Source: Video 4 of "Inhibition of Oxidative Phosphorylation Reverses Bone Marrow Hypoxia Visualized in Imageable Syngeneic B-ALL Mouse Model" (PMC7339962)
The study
The authors transplant fluorescent mouse B-cell acute lymphoblastic leukemia (B-ALL) cells, driven by the p190 BCR-ABL oncogene, into immunocompetent mice and use intravital two-photon microscopy and other methods to study the leukemia cells, blood vessels and oxygen in the bone marrow.

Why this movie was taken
It is part of the basic description of the model, placing leukemia cells relative to bone-forming cells and vessels. It is a single-panel time-lapse inside the calvaria (skull) bone marrow of a living, anaesthetised 2.3ColGFP (OB-GFP) mouse, on day 3 after intravenous infusion of the cells; no drug treatment is mentioned. Red: B-ALL cells (tdTomato, with low mCherry). Green: GFP in osteoblasts and osteocytes. Blue: the blood dye BSA-AF647, given intravenously; the methods say dyes were injected right before imaging. The scale bar runs from 0 to 250 µm. The frame interval and total duration are not stated.

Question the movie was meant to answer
Where are the leukemia cells relative to the GFP-positive cells and the blood, and do they move or change over the recording?

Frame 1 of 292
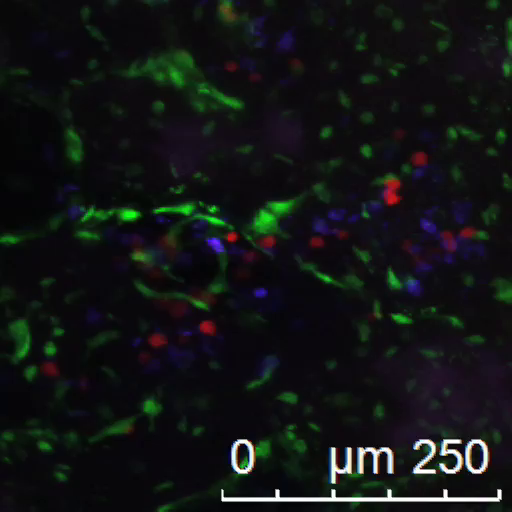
The calvarial marrow lies in small cavities within the skull bone, where sinusoids feed blood-forming cells and osteoblasts line the inner bone surface. Osteoblasts that become buried in matrix turn into osteocytes. The 2.3ColGFP reporter marks both: here the elongated, bright cells forming strips and arcs are probably osteoblasts outlining the cavities, and the small, scattered cells between cavities are probably osteocytes, so GFP also maps where bone ends and marrow begins.

Three days after infusion, B-ALL cells have already reached this marrow, but sparsely. About two dozen tdTomato-positive cells, rounded and roughly 12–15 µm across, sit singly or in small groups, including one touching pair. Most occupy the cavities; some lie within about a cell diameter of GFP-positive cells, others farther off. Whether they settled separately or some are already daughters of local division cannot be told from one frame.

The channel meant for BSA-AF647 outlines no vessels, so labelled plasma may not be circulating here yet. Its signal comes from compact, cell-sized bodies that share the leukemia cells' pockets. They could be autofluorescent marrow cells or phagocytes holding dye from an earlier dose, and nothing here identifies them. Closeness to them is therefore no evidence for closeness to flowing blood. The recording will test whether leukemia cells crawl, stay put or divide against the fixed bone landmarks.

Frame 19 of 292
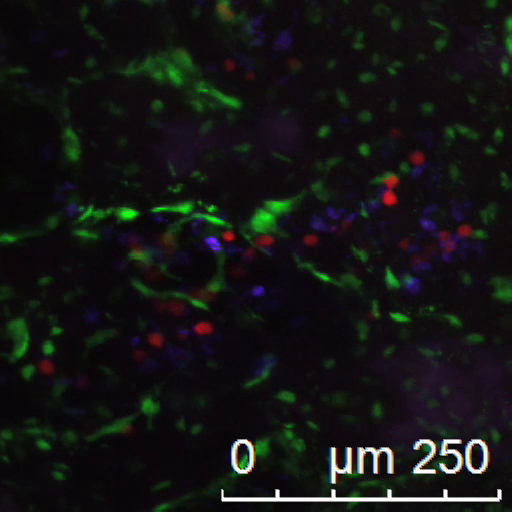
One B-ALL cell is crawling through the central pocket while most stay in place and change shape. A dim tdTomato-positive cell beside the compact far-red bodies sits round for the first two thirds of the interval, then draws out and advances about 9–10 µm toward the touching pair. GFP-positive osteoblasts and osteocytes drift together by only about 2 µm, so this is not tissue movement. Rounding, stretching and then shifting its centre suggests amoeboid, actin-driven crawling. A neighbour in the same pocket creeps about 4 µm; most other leukemia cells stay within about 2 µm of where they began, held by adhesion or confined by neighbours.

The touching pair alters its contact: the irregular lower cell rounds up and the two centres separate from about 12 to 15 µm, leaving a narrower junction. They could be recent daughters, but no division is visible, so two neighbours loosening contact fits equally well.

The far-red signal stays in the same compact bodies and still outlines no vessel.

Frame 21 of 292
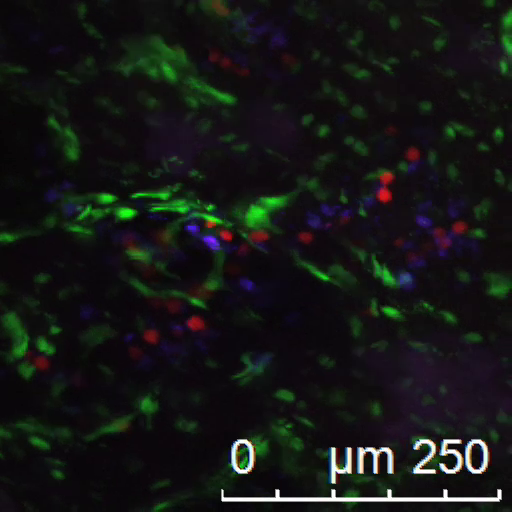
The marrow and its surrounding bone have moved together, and no leukemia cell has clearly migrated or divided. Between two successive recordings, many osteoblasts, osteocytes, B-ALL cells and far-red bodies jump about 5 µm in the same direction, while others hardly move. A movement of the animal, such as a deep breath, a muscle twitch or handling, would probably do this.

Extra tdTomato-positive cells seem to appear beside the osteoblast arc, in the upper group and next to the lone cell at the far edge. A second osteoblast row and a second far-red body appear alongside neighbours displaced the same way, roughly 10–25 µm. Bone-embedded tissue cannot duplicate that fast, so these are probably the same cells recorded twice as the tissue moved. Doubling of some structures but not others would fit several depths being scanned in turn and combined.

The touching pair keeps its spacing of about 16 µm. Any small advance of the crawling cell in the pocket cannot be separated from this movement.

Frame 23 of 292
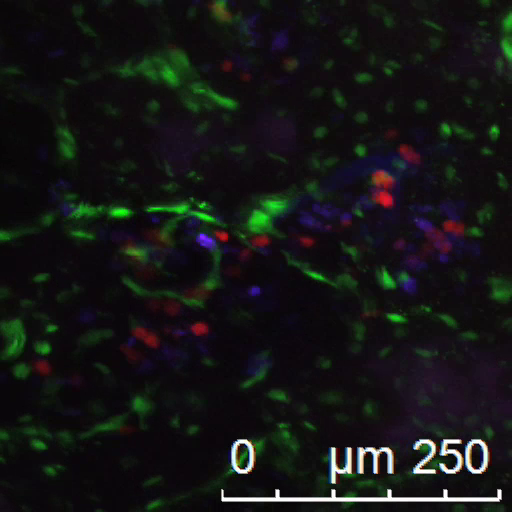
The marrow has moved again in one abrupt step, and the leukemia cells have stayed put within it. The doubled osteoblast row becomes single again, and the extra far-red body and extra B-ALL cells beside the arc, in the upper group and near the lone far-edge cell disappear together. This strengthens the reading that they were displaced copies, not new cells.

Meanwhile, several B-ALL cells elsewhere, including one in the lower pocket and the members of the touching pair, become elongated or two-lobed along similar diagonals. Cells so far apart are unlikely to divide or polarise in step, so tissue motion is the likelier cause. That a different set of structures is doubled this time suggests the movement struck while another depth was being scanned.

A faint band of BSA-AF647, roughly 100 µm long, now runs from the bright osteoblasts to that pair. The place was dark just before, and the wide spaces elsewhere in the marrow remain dark. It could be freshly injected dye entering one vessel or a vessel brought into view by the movement. The pair may therefore lie beside blood, although one recording cannot show flow or wall contact.

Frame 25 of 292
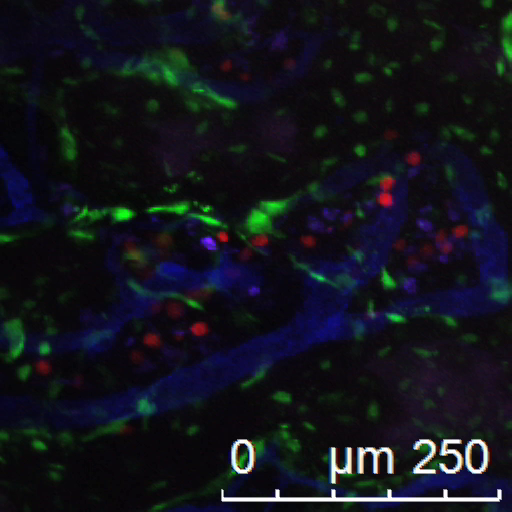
Blood-borne BSA-AF647 has now filled the marrow vessels, so this interval probably captures the arrival of freshly injected dye. Between two successive recordings a connected network appears: a trunk roughly 30 µm wide, broadening to about 40 µm at its branch point, runs along the lower pockets, branches, and loops around the cluster near the far bone edge. Most osteoblasts and osteocytes keep their positions, so a focus change alone cannot explain this. The faint band was therefore probably the first dye arriving, and handling of the animal for the injection may also have caused the abrupt tissue movements. Wide, branching channels like these are typical of marrow sinusoids, and the spaces more than about 10 µm from their edges show no added dye yet.

Most B-ALL cells lie in the dye-free spaces between vessels, suggesting they have left the circulation; the pair sits at a vessel margin. The compact far-red bodies lie mostly outside the filled lumens and do not brighten as the vessels fill, so they are not vessel fragments and are probably autofluorescent cells or cells holding older dye.

Most leukemia cells are round again and barely displaced, confirming that their elongation came from tissue motion. The crawling cell in the pocket is the exception: it is drawn out to nearly 20 µm and its centre lies about 4 µm farther on.

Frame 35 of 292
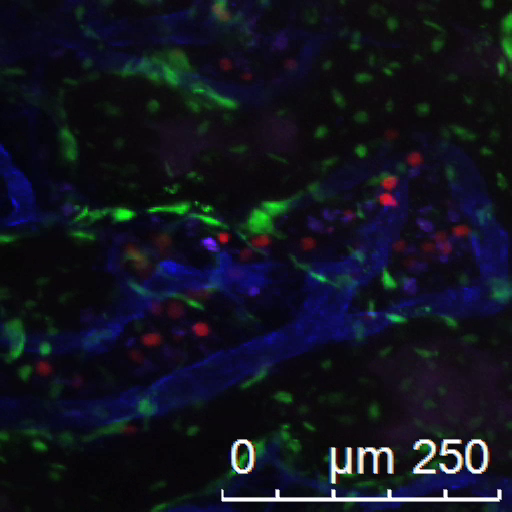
Dye-labelled plasma is still reaching the marrow: the sinusoids stay perfused and their BSA-AF647 signal rises by about a fifth, while the fill remains fairly even. At the same time a faint, diffuse signal builds up in the spaces between vessels. In marrow 10–20 µm from the nearest sinusoid it climbs from nothing to about a tenth of the lumen signal, roughly three times or more the rise in bone at the same distance. Optical blur alone would have shown it as soon as the vessels filled, so some labelled albumin is probably crossing the sinusoid wall. Small vessels filling late at other depths could contribute. In other marrow imaging, vessels in leukemic mice leak more than controls (PMC5598545), but without a leukemia-free mouse this leak cannot be ascribed to the leukemia.

Most B-ALL cells hold their positions to within about 1–3 µm. The crawling cell in the pocket completes its advance of about 5 µm and rounds up, beginning a pause. The pair remains about 15 µm apart, and its lower member now looks irregular; no division is evident. The compact far-red bodies keep their place and brightness, so they take up no detectable fresh dye.

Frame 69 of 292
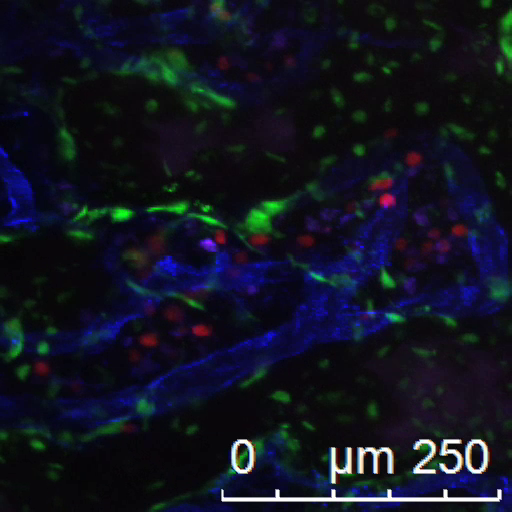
The sinusoidal endothelium is probably now taking up BSA-AF647 from the blood. The dye gradually changes from a fairly even fill to bright specks across the trunk and its branch point, while parts of the trunk's margin stand out against a dimmer lumen. Much of the speckle pattern stays in the same places on the vessel, which excludes dye carried on flowing blood cells. Marrow sinusoidal endothelium carries the scavenger receptor stabilin-2 (PMC8630019), which in liver helps clear modified albumin (PMC10625979), so the specks are probably loaded endosomes, although dye stuck to the wall remains possible. The faint signal in the spaces holding leukemia cells rises little further, so any leak from the sinusoids has levelled off.

Most B-ALL cells move only 1–3 µm with the tissue. The crawler in the pocket becomes faint and irregular and shifts about 6 µm toward the pair. In the pair, the lower member rounds up, while late in the interval the upper one stretches to about 20 µm and shifts roughly 5 µm toward an adjoining GFP-positive cell. That exceeds local drift, so it is probably active probing, but a brief motion distortion is possible. The centres stay about 16 µm apart, with no visible division.

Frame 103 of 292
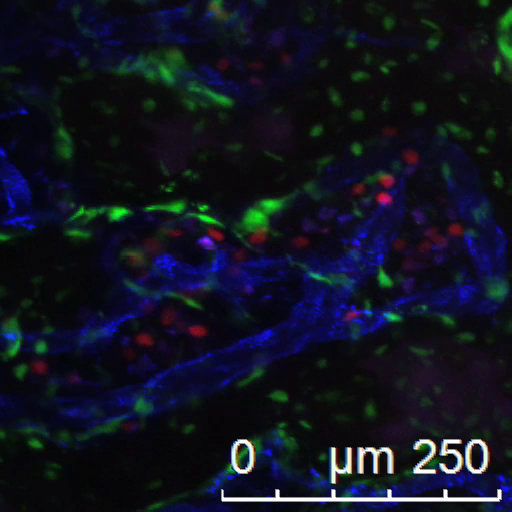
Two B-ALL cells are now crawling through the marrow while most stay anchored. The GFP-positive landmarks drift together by only about 2–3 µm, yet a tdTomato-positive cell at the sinusoid branch point moves roughly 10 µm along the vessel, brightening and rounding before it lengthens again. The dim cell that set out earlier from the central pocket resumes its travel, moving about 18 µm toward the pair's upper member and brightening late. Its stop-and-go progress and changing shape suggest actin-driven crawling, and the brightening suggests movement into the focal plane. Overlap with dye cannot tell whether the branch-point cell is inside the vessel or against its wall.

The pair's upper cell retracts and rounds up, supporting the earlier probing interpretation; the centres stay about 15 µm apart. Another B-ALL cell appears late beneath the osteoblast arc, more likely from another depth than by an unseen division.

The sinusoids stay speckled, consistent with continued endothelial uptake, while the spaces around the leukemia cells keep only a faint dye signal.

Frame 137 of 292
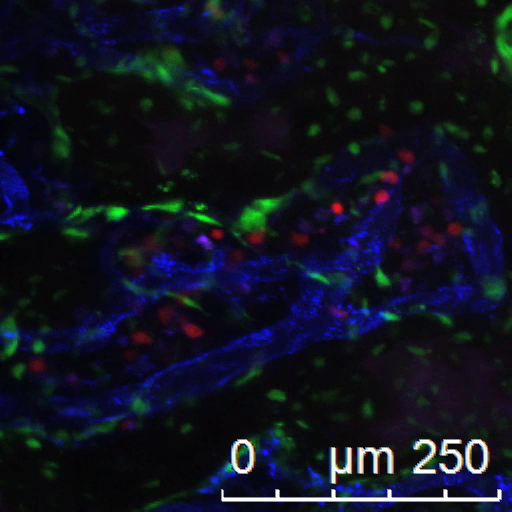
A B-ALL cell is now clearly crawling through the marrow, in the dye-free space between the bone edge and the sinusoid. The dim cell that had approached the pair turns away and travels about 25 µm beyond tissue drift, heading into the pocket. It brightens, becomes pointed and elongated while advancing, then rounds up and nearly stops. This sequence suggests amoeboid, actomyosin-driven migration with pauses. Its reversal weakens any idea that the pair attracts it; the brightening probably reflects entry into focus or compaction.

The pair's upper cell shifts roughly 5–6 µm, widening the centre spacing from about 16 to 20 µm, so the contact is loosening without visible division. The branch-point cell continues about 8–9 µm along the vessel, rounding, lengthening, then dimming as it probably leaves the focal plane. Its slow pace argues against free flow in blood. Most other leukemia cells remain anchored.

Dye specks in the sinusoids become coarser, consistent with continued endothelial uptake, and the surrounding spaces stay largely dark.

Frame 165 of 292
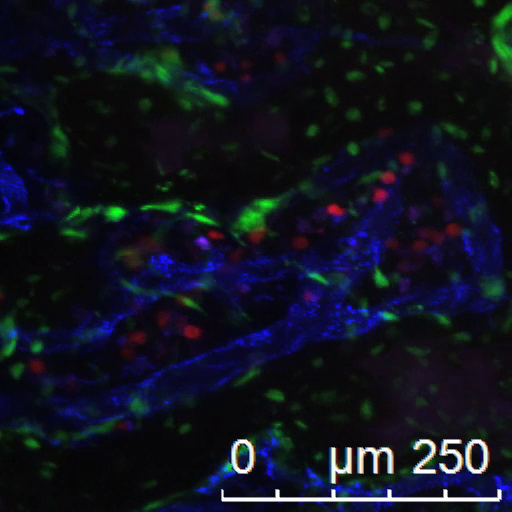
A B-ALL cell is now crawling persistently across the sinusoid branch point. The tdTomato-positive cell there moves roughly 25–30 µm toward the dye-free pocket on the other side, while the osteoblasts and osteocytes drift only 1–2 µm. It starts stretched and faint, covers most of the distance in the first third of the interval, then becomes compact and slows near the vessel margin. This suggests stretching to advance followed by contraction, so its earlier dimming was probably a brief thinning or depth change rather than loss from the plane. Its stepwise progress fits crawling on or along the endothelium, but the overlap with dye still cannot tell whether it is inside the vessel or against its outer wall.

The cell that had crawled into the pocket stays put but becomes angular, extending different edges in turn, probably probing during a pause. Another cell flattens beside the osteoblast arc. The pair closes from about 20 to 17 µm, so its loosening has not continued; no division is evident. Dye distribution changes little.

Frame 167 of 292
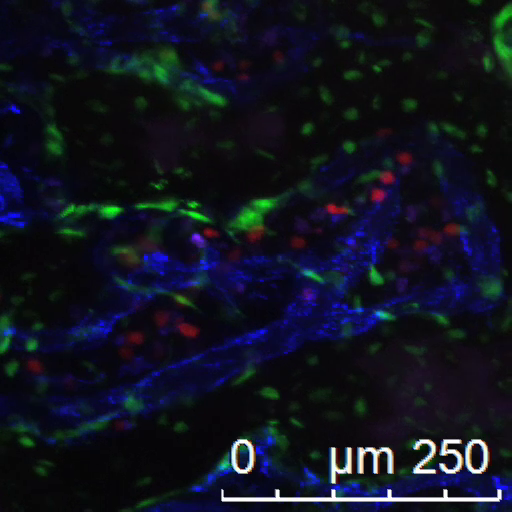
The marrow and bone have shifted together in one abrupt step, while the leukemia cells show no convincing migration. Between two successive recordings, the osteoblast arc and the B-ALL cells beside it move about 4–5 µm in one direction, but the leukemia cells near the far bone edge move 1 µm or less, even though a GFP-positive cell close to them moves almost as far as the arc. A breath or muscle twitch during scanning could probably give this uneven shift, since different parts and depths of the tissue are recorded at slightly different moments.

The B-ALL cell paused in the pocket and one in the lower pocket both lengthen in that same step. For the lower-pocket cell this is probably motion. The pocket cell is drawn out to nearly 20 µm while its nearest neighbours shift only 1–2 µm and keep their shape, so at least part of its length is probably a real protrusion. The branch-point cell stays compact near the vessel margin, so its pause continues, and the pair remains about 17–18 µm apart.

BSA-AF647 stays in the speckled vessels. The slightly clearer ring beneath the osteoblast arc probably reflects a small depth change rather than new perfusion.

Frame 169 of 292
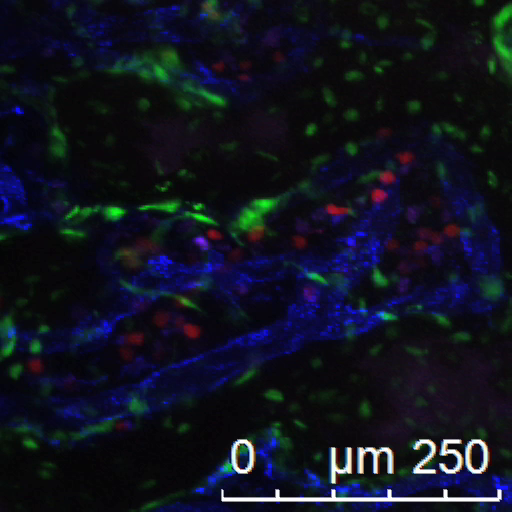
The marrow and its bone have sprung back, and no B-ALL cell clearly migrates or divides. The GFP-positive osteoblasts of the arc, many osteocytes and the tdTomato-positive cells beside the arc return about 3–4 µm against the direction of the previous jump, ending within about 1 µm of where they were before it, while the leukemia cells near the far bone edge again move about 1 µm. A displacement that reverses at once fits a breath or muscle twitch rather than drift of the tissue.

The elongated leukemia cell in the lower pocket is now rounder, supporting the view that motion briefly stretched its appearance. The cell paused beside the pair stays drawn out to nearly 20 µm although the tissue has returned, which favours real probing or attachment; its body has not advanced. The pair remains about 18 µm apart.

BSA-AF647 stays in the speckled sinusoids, consistent with endothelial retention, and the spaces holding leukemia cells keep only a faint signal.

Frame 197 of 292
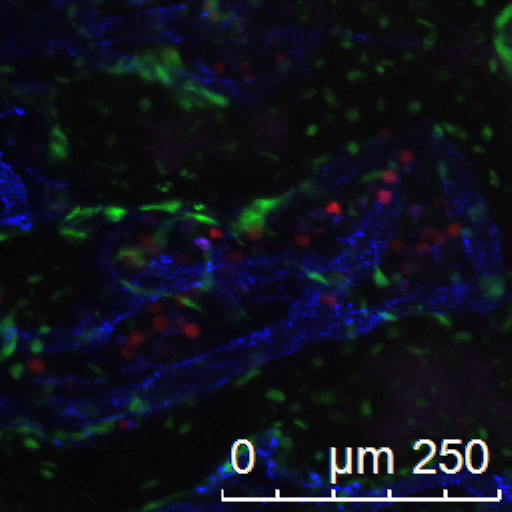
The B-ALL cell at the sinusoid branch point has ended its pause and reversed, so its crawling is intermittent and not firmly directed toward the pocket. It stays near the vessel margin at first, then spreads and advances about 17 µm back across the speckled branch point, while GFP-positive landmarks drift only 1–2 µm. Spreading before net movement suggests an amoeboid cell re-polarising its actin. Its overlap with dye lessens, perhaps through a depth change, so its side of the vessel wall remains unresolved.

The pocket cell that paused earlier shortens, lengthens again, then becomes compact without net travel. Nearby cells do not stretch in step, which favours probing over tissue motion. The pair's lower member shifts 3–4 µm toward the vessel, leaving the centres about 19 µm apart.

Another tdTomato-positive cell appears in the lower pocket, probably from another depth; no division is visible. Dye remains speckled in the sinusoids, and most leukemia cells stay put.

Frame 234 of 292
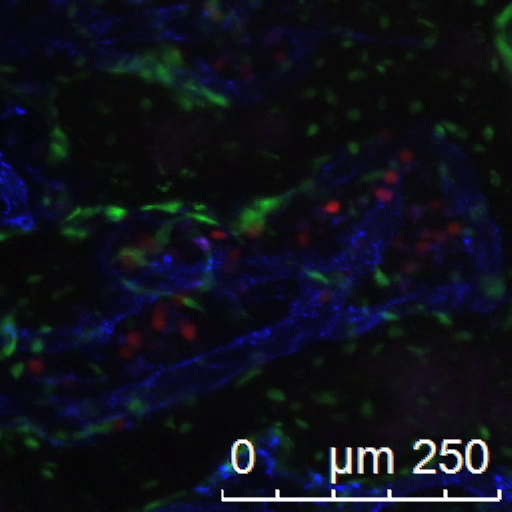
The B-ALL cells are mostly remodelling their shape and contacts in place, and the crawling seen earlier has quieted. The branch-point cell ends its reversal: it shifts only about 5 µm early, then stays put and dims more than its neighbours, probably changing depth or flattening. The bright cell in the pocket also holds position, so both motile cells are now in a pause.

In the lower pocket, the recently appeared tdTomato-positive cell and its neighbour draw together into one body about 20 µm long, while the cell beside them becomes irregular and shifts roughly 4 µm toward them. This could be contact or overlap in depth; it runs opposite to a division. The cell under the osteoblast arc flattens late, and the pair's lower member widens while the centres sit about 17 µm apart.

BSA-AF647 specks become fainter, but GFP in the bone and tdTomato in stationary leukemia cells fade over the same interval by a similar fraction, about 15–20%. Bleaching, or another loss of detected light shared by all channels, therefore explains this better than clearance of dye from plasma or digestion in endosomes. The specks keep their positions, and the spaces holding leukemia cells stay largely dark.

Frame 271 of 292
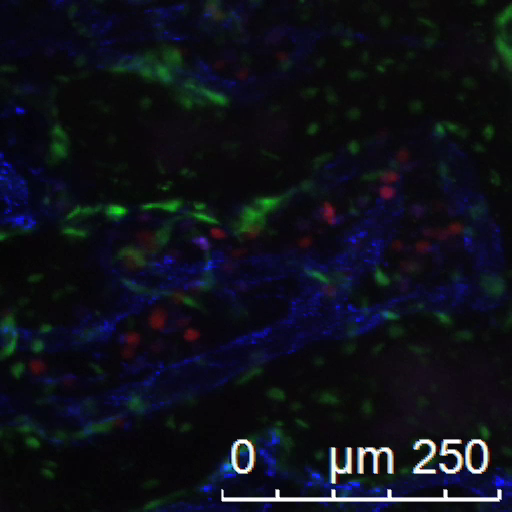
The B-ALL cell paused in the central pocket has become active again, but it is mostly reshaping rather than travelling. GFP-positive landmarks drift by only about 1 µm, yet this compact cell soon becomes lobed and angular, bulges first toward the bone edge and then back, and ends drawn out to about 20 µm with its centre shifted roughly 6 µm. Successive protrusions without persistent advance probably reflect actomyosin-driven probing. Its lobes could suggest division or an overlapping neighbour, but two distinct daughters do not separate.

The branch-point cell, though dim, also creeps: it moves about 7–8 µm in the first half of the interval toward the GFP-positive cell beside the vessel, then stops.

In the lower pocket, the body formed when two cells drew together rounds up, while its irregular neighbour becomes compact and shifts about 5 µm away. This favours transient contact or overlap in depth over stable clustering. The original pair's lower member also rounds, and its centres close to about 14 µm, so these neighbours remain associated.

BSA-AF647 remains speckled in the sinusoids, with no new dye visible in the leukemia spaces.

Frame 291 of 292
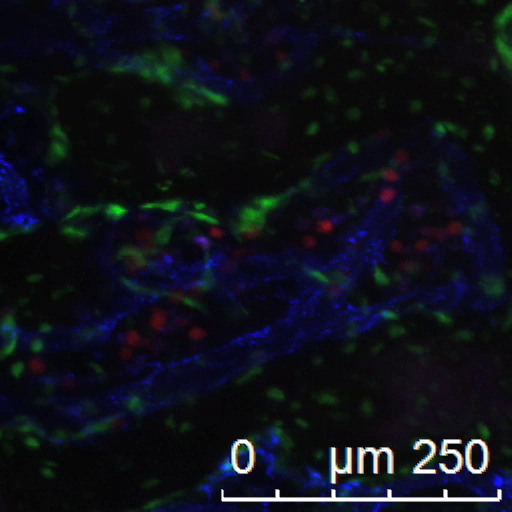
The active B-ALL cell in the central pocket has turned its probing into a real advance. Drawn out at first, it moves about 12–13 µm away from the bone edge, mostly in the first half of the interval, then puts out several pointed corners, flattens and finally rounds up to about 13 µm, while GFP-positive landmarks drift 1 µm or less. This extend, advance and contract sequence fits amoeboid, actomyosin-driven crawling. It rounds up as one cell, so its earlier lobes did not lead to division. After its excursion to the pair and back it ends only about 6 µm from where it started the recording, so it has explored the pocket rather than left it. It also ends about 19–20 µm from a dim leukemia cell, having begun the interval more than 30 µm away, though this need not mean attraction.

The branch-point cell steps forward roughly 9–10 µm early, then draws back part of the way and dims. The pair reopens from about 14 to 18 µm, so its contact flexes rather than tightening steadily.

Other leukemia cells stay within a few micrometres during this interval. The BSA-AF647 remains speckled along the sinusoids, with no new dye visible in the spaces between them. The population is therefore mostly resident, with a few intermittent crawlers.

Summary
In the calvarial marrow, GFP-positive osteoblasts line bone cavities in which sinusoids and leukemia cells share the space. Three days after infusion, B-ALL cells are already present as singles and small groups (frame 1). BSA-AF647 appears as a faint band at frame 23 and fills a branching sinusoid network by frame 25, placing most leukemia cells in the dye-free spaces between vessels. Between frames 25 and about 41 a faint diffuse signal, about a tenth of the lumen's, also builds up in those spaces, probably a modest leak of albumin. From about frame 35 to 137 the even fill becomes speckled; the specks stay in place and persist to frame 291, probably because endothelium takes up the dye. All signals then fade together, most clearly from about 165 to 234, as bleaching would do. Most bright B-ALL cells end within about one cell diameter of where they were at frame 25, changing shape as though adherent or confined. A minority crawl in bouts. One leaves its place in the central pocket by frame 19, approaches the touching pair by 103, returns by 137, pauses, and moves again between 234 and 291, ending about 6 µm from its start. Another crosses the branch point between 137 and 165, partly reverses by 197 and creeps again after 234. The abrupt shifts at frames 21–25 and 167–169 are tissue motion, the second springing back at once. No division is seen. Each recording is shown for two frames, giving about 146 time points; elapsed time is unknown.

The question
The movie answers this partly. At frame 25, of 27 tdTomato-positive bodies detected, most lie in marrow outside filled vessels: about ten are centred within 10 µm of a vessel edge and all within about 30 µm, while only about five are centred within 10 µm of a GFP-positive cell and others are up to about 50 µm away. Cells over bright dye are harder to detect. This does not show preference for either, because nothing is compared with random positions and depth is unresolved. Distance to blood can be judged only from frame 25. The movement answer is clearer: most cells are resident and change shape, while a few crawl intermittently throughout the recording (frames 15–29, 69–197 and 234–291). Without a frame interval, no speed can be given, and absence of visible division says little about proliferation.

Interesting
First, BSA-AF647 changes from an even fill to lasting specks (frames 35–137), and some signal reaches the spaces between vessels. Because the specks keep their positions, flowing blood cells are excluded. Sinusoidal endothelium may be endocytosing albumin: it carries the scavenger receptor stabilin-2 (PMC8630019), which in liver helps clear modified albumin (PMC10625979). I am moderately confident, though dye could stick to the wall. The leak is less certain, since small vessels at other depths could add signal. An endothelial reporter, a later plasma tracer, scavenger-receptor blockade and a leukemia-free mouse would test this.

Second, crawling is confined to a few cells, including one that returns almost to its starting point and one that reverses at a branch point. This looks like local exploration rather than directed travel; motile and anchored states may coexist, or cells may switch between them. Early AML and T-ALL cells are also motile in calvarial marrow (PMC6446728). Movement is fairly certain; cell identity is less so, since a phagocyte that had engulfed tdTomato could look similar. Timed z-stacks, macrophage labelling and CXCR4 blockade would help.

Third, compact bodies giving far-red signal sit in the leukemia pockets before the dye fills the vessels (frame 1). They do not brighten when dye arrives and later fade, which argues against uptake of fresh dye and favours autofluorescent cells, or cells holding older dye; confidence is moderate. Imaging uninjected mice spectrally and labelling macrophages would distinguish these, and comparison with leukemia-free marrow would test any association.

